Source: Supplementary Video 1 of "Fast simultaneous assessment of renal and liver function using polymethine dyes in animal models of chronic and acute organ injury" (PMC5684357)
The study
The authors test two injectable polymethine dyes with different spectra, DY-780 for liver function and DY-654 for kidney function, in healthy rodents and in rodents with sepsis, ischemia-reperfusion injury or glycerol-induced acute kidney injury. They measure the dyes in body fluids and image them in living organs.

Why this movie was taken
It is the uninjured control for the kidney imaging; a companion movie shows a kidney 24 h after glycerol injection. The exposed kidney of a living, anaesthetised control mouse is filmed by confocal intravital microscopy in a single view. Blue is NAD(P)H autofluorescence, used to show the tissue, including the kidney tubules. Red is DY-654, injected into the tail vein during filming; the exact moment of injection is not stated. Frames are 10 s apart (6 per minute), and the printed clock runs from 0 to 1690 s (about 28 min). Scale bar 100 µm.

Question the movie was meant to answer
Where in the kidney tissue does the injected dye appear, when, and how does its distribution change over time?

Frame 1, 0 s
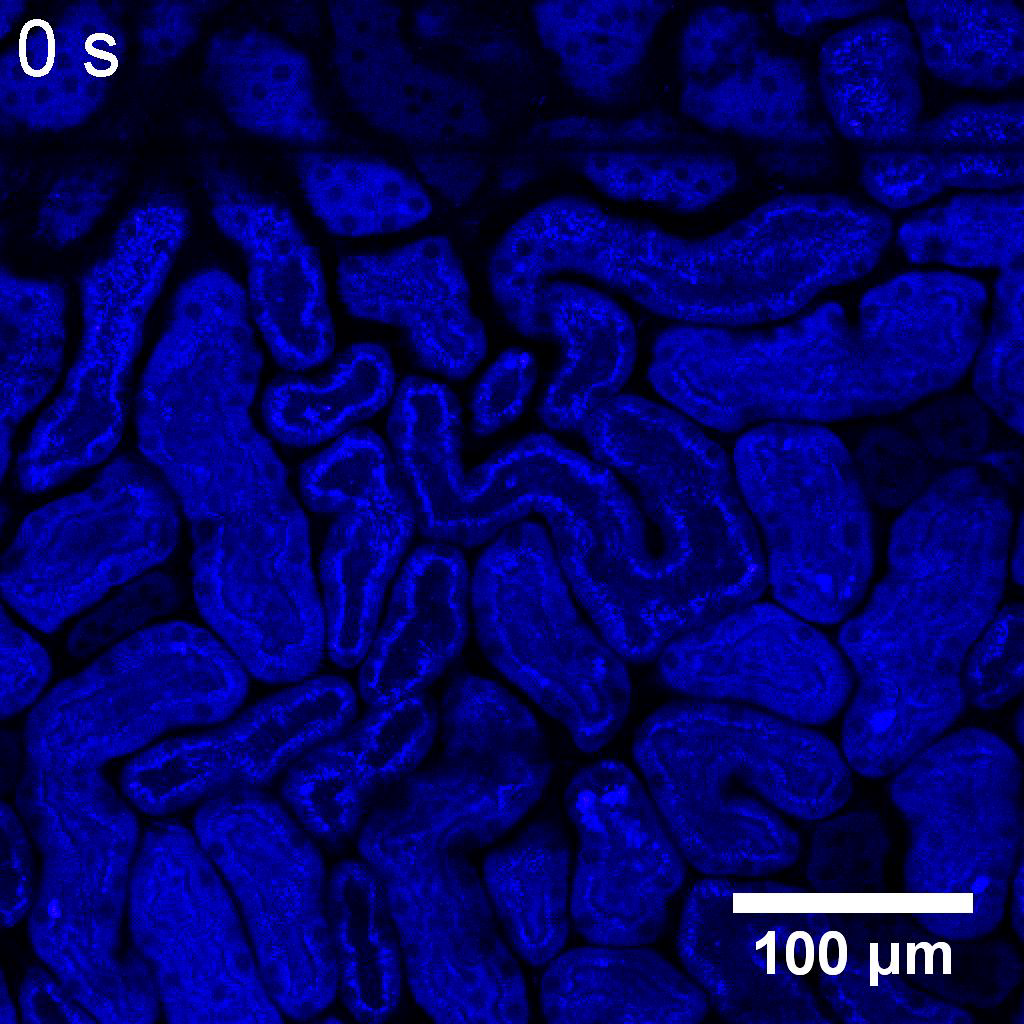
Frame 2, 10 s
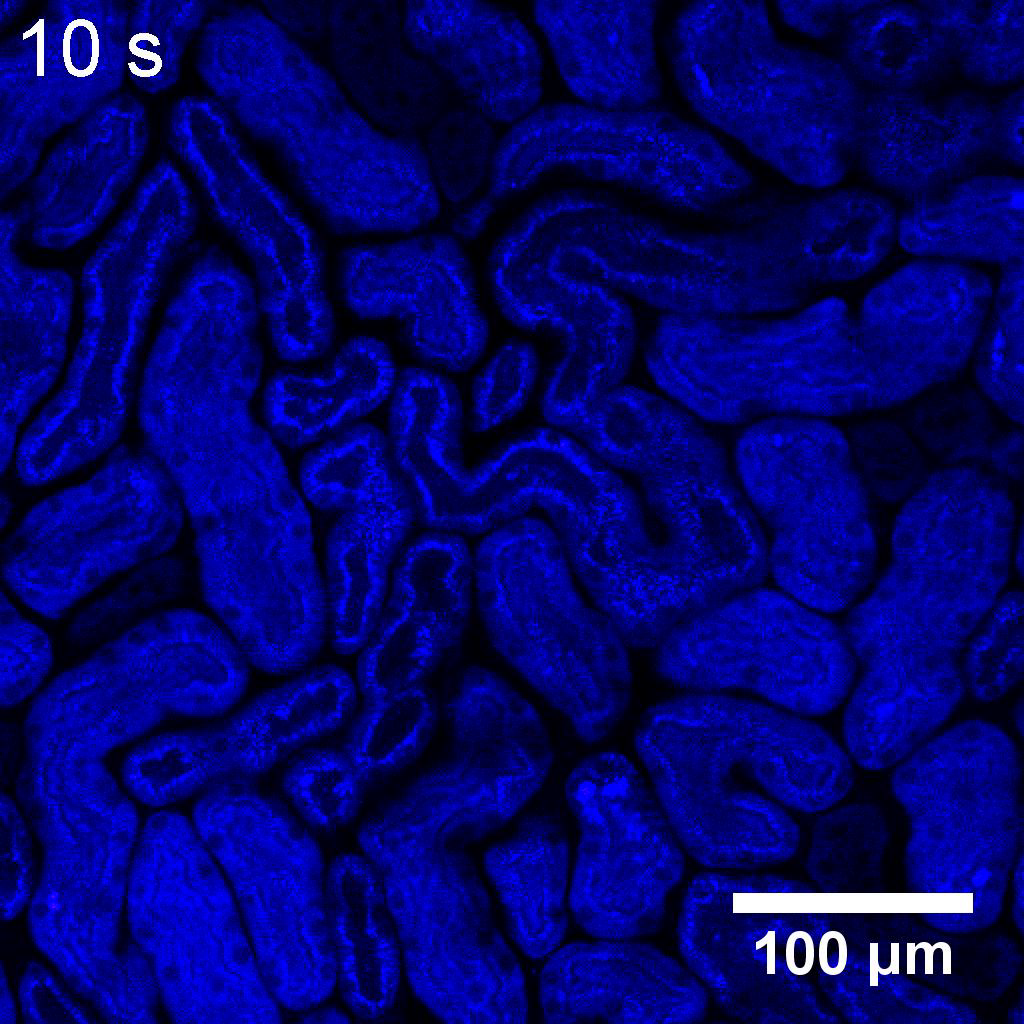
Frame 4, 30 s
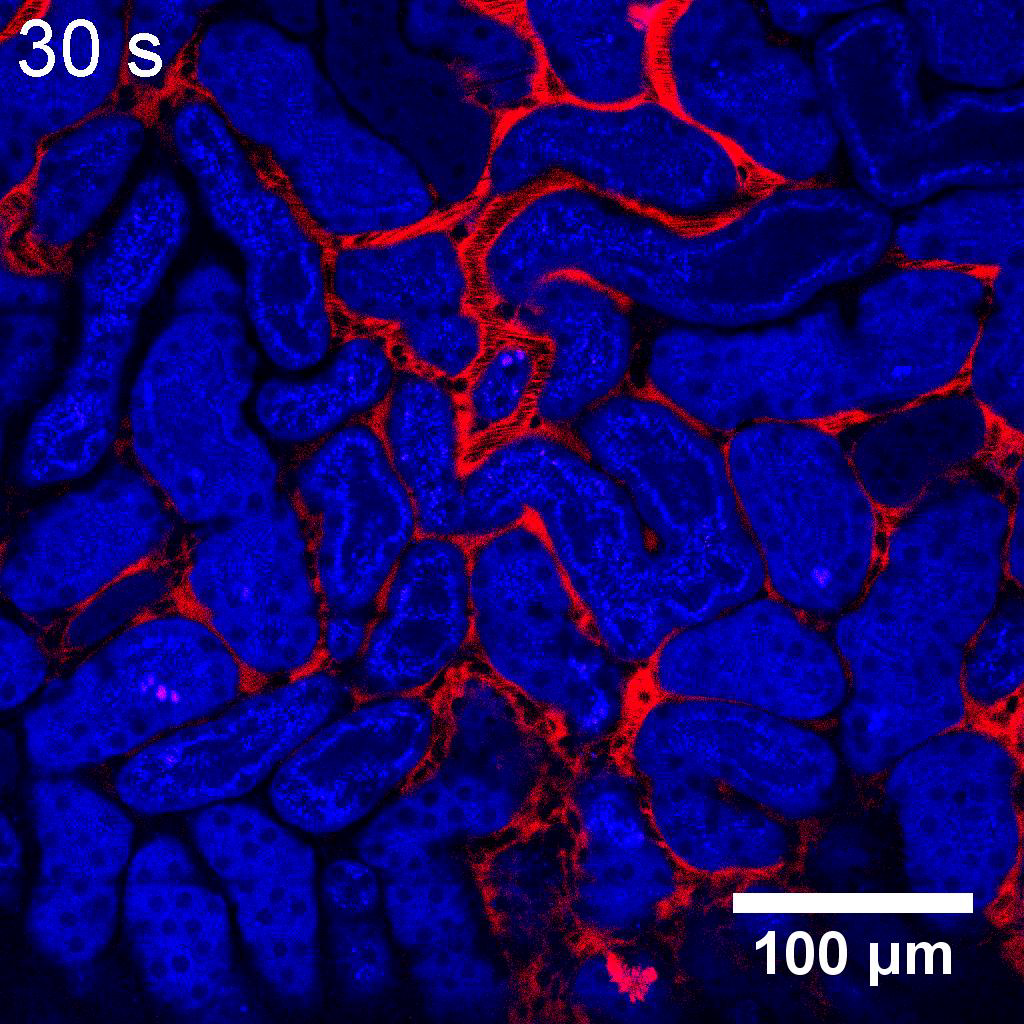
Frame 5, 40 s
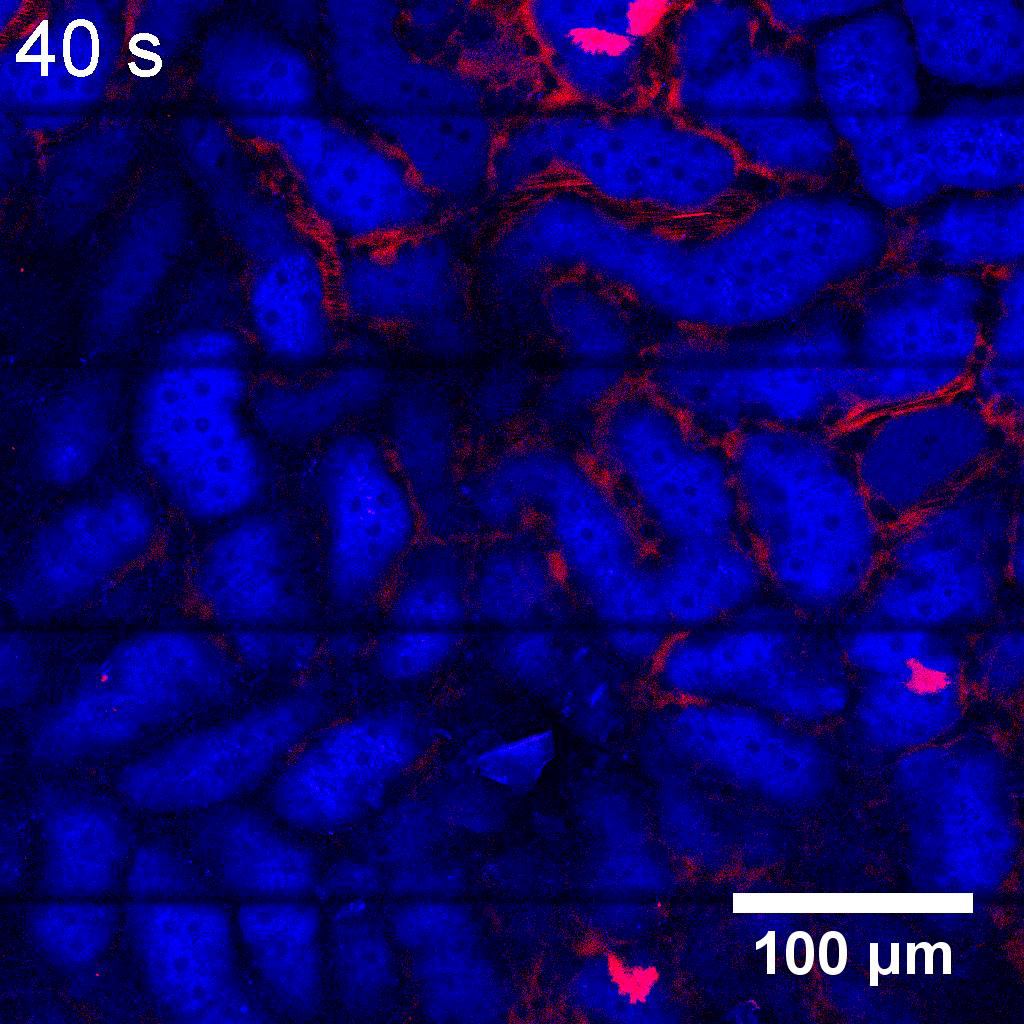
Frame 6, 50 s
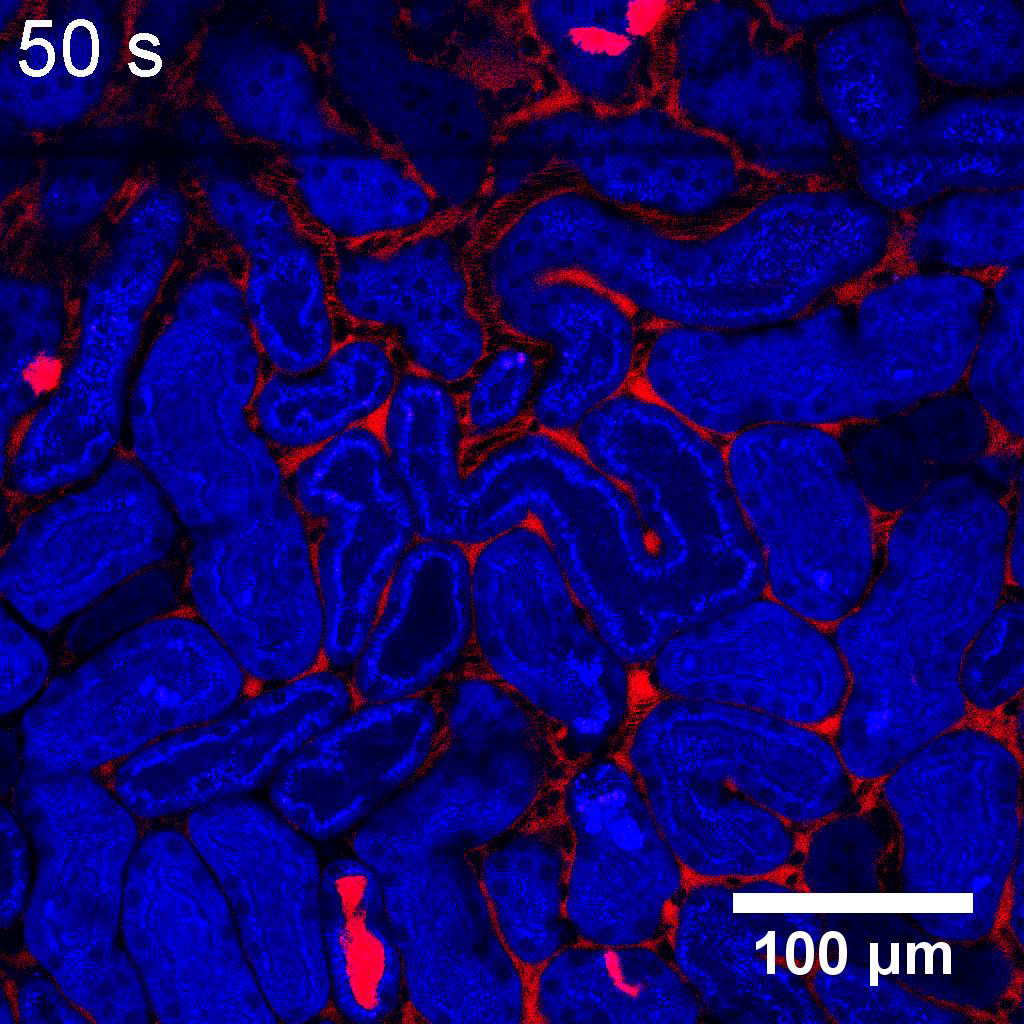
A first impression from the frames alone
The control patch appears to start with collapsed broad tubules and low filtration. Seen: before any dye is visible, most broad tubules already have line-like lumens. They later open one after another around wide dye columns, and many stay open. Small luminal patches appear at 30-50 s and then hardly move for more than 100 s. Established: proximal lumens are normally open in a filtering kidney and collapse when filtration stops while reabsorption continues. Inference: much of this uninjured patch may have been underfiltering at the start, perhaps from anaesthesia, exteriorisation or contact pressure. If so, the movie records recovery of filtration as well as dye handling, which matters when it serves as the baseline for injured kidneys. Slim tubules were already open, so any arrest was incomplete or segment-specific.

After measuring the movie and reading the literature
Control kidney patch begins shut, then partly reopens
In this movie of a supposedly normal mouse kidney, the wide tubules sampled have almost no open channel before the dye arrives (16 of 16), the first dye in the tubules barely moves for about 100 seconds, and the blood vessels then clear just as the slim tubules widen, so the field probably starts under-filtering and recovers only in part.

What cannot be tested comes first: there is no depth stack, pressure record, glomerulus or flow speed, so filtration is inferred from lumen shape and dye. Everything below concerns one field of one mouse.

A filtering kidney keeps its proximal tubules inflated; when filtration stops and reabsorption continues, they empty and shut (established knowledge). The first reader proposed that this control begins in that state. The pixels largely agree, with corrections.

Before dye arrives, broad tubules show only a line or pleated seam, with little dark lumen in 16 of 16 boxes. That score does not separate them from slim tubules at this stage; the eye does. Of five luminal dye patches present in the first minute, three stay steady until about 140 s, one swells and shrinks, one shrinks and shifts. Broad tubules are reached singly: four of 16 by 390 s, ten ever, six never. Only four of the ten show a clear dark lumen afterwards, and it later narrows in three.

Slim tubules with bright apical granules, probably early proximal segments (inference), were not simply open. Five of five widen at frames 16-20, five of five narrow as dye builds up, and three of five rebound clearly at frames 35-36. One widens twelve frames before it carries dye, so dye did not inflate that one.

Capillary dye is flat from frame 10 to 15 and then loses about nine tenths by frame 20, just as slim tubules widen and a dye column crosses the field. Smooth whole-body clearance would not pause and then drop. Streaks in vessels at frame 4 are mostly absent at 7 and 12 (by eye). A local perfusion stall ending at about 145 s is the simplest reading. Against it, a texture-contrast measure did not tell frame 4 from the plateau, and capillary texture is less constant than immobile luminal dye.

Focus drift is the main technical rival: sharpness slips at the key moment, though changes are tubule-specific and partly reversible. Downstream position explains why broad segments come later, not why they start shut.

Both other movies also begin with shut or narrow lumens (2 of 2, by eye), suggesting a preparation effect. Its cause is untested.

The paper describes sequential filling, and Fig. 5A shows wide control lumens; closure is not mentioned in what was read, and Supplementary Figure 3's panels could not be viewed. The nearest opened paper reports low single-nephron filtration after clamping. What remains new is only the instance: a control whose first minutes are an unsafe normal baseline.

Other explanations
1. Focus change. FOR: sharpness falls over frames 15-22, slow drift. AGAINST: opening is tubule by tubule; slim lumens narrow and reopen with shifts of 0.5 px or less. No z-stack, so axial drift is untested. About 0.12 as whole explanation; minor contributor likely.
2. Normal segment order and transit: broad segments (probably S2) are downstream. FOR: slim tubules with bright apical granules are dyed first, and autofluorescence separates S1 from S2. AGAINST: shut lumens before dye, steady dye for about 100 s, ten-minute delays, 6 of 16 broad boxes never reached. About 0.1 alone.
3. Injection reaction (volume, dye, handling). FOR: motion bands at frames 5-6, stall straight afterwards. AGAINST: lumens shut already in frames 1-2. Plausible cause of the 60-145 s stall (about 0.35), not of the initial state.
4. Dye opened the lumens osmotically. AGAINST: the right-hand slim box widens at frame 17 at red 1-2, 12 frames before it carries dye (1 of 5 slim boxes; the other four carry dye as they widen). About 0.08.
5. Hidden acquisition gap near 150 s. Gradual decay over frames 16-20 and small shifts argue against. About 0.05.
6. Dye signal leaking into blue mimics narrowing in the second cycle. AGAINST: strong dye at frame 16 left the lumen dark, weak dye at frame 31 did not. Possible contributor where dye is concentrated.

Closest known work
Nearest opened: PMC9192459, single-nephron filtration by linescan in an exteriorised kidney with arterial pressure monitored; filtration falls after clamping (13.17 vs 19.43 nl/min), with debris and congestion. Same: low filtration after poor perfusion. Different: deliberate ischaemia; no shut-then-reopened control lumens in the passages read.
PMC8050301 (opened): patent lumens before ischaemia, narrowed or blocked in 30-40% of imaged tubules within 10 min of reperfusion. Different: injury in rats.
PMC8210690 (opened): mouse filtration by dye shift through a window one day after surgery.
PMC9522658 (opened): S1 and S2 told apart by autofluorescence.
PMC8988037 (opened): review; no collapse pitfall returned.
PMC12128961 (not opened): capillary perfusion defects from S1 in cisplatin injury.
Left as new: only the instance, a published uninjured control that begins shut, with capillary washout and slim-tubule widening coinciding. Collapse on loss of filtration is classical micropuncture knowledge, stated from general knowledge and not retrieved.

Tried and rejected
A striping measure on registered frames tracks half-pixel interpolation, not blood flow: rejected. Its raw-frame replacement did not separate flowing from stalled capillaries (0.16-0.21 in frames 4-15), which went against the stall reading; loss of streaks rests on inspection of a check. Raw lag correlations are dominated by vessel shape; the bandpass version with immobile luminal dye as control gave 0.57-0.78 against 0.65-0.98, short of full stasis. The first openness score counted dye as open and was replaced by dark share, which misses dye-filled lumens and does not separate slim from broad before dye. Late rise of blue in six of six never-dyed broad boxes (156 to 202, 179 to 200, 195 to 221, 157 to 204, 160 to 202, 150 to 178) and fall in four of five slim ones (rise in one, 125 to 133) could mean more reduced NAD(P)H without flow, but geometry and focus could do the same: not used.

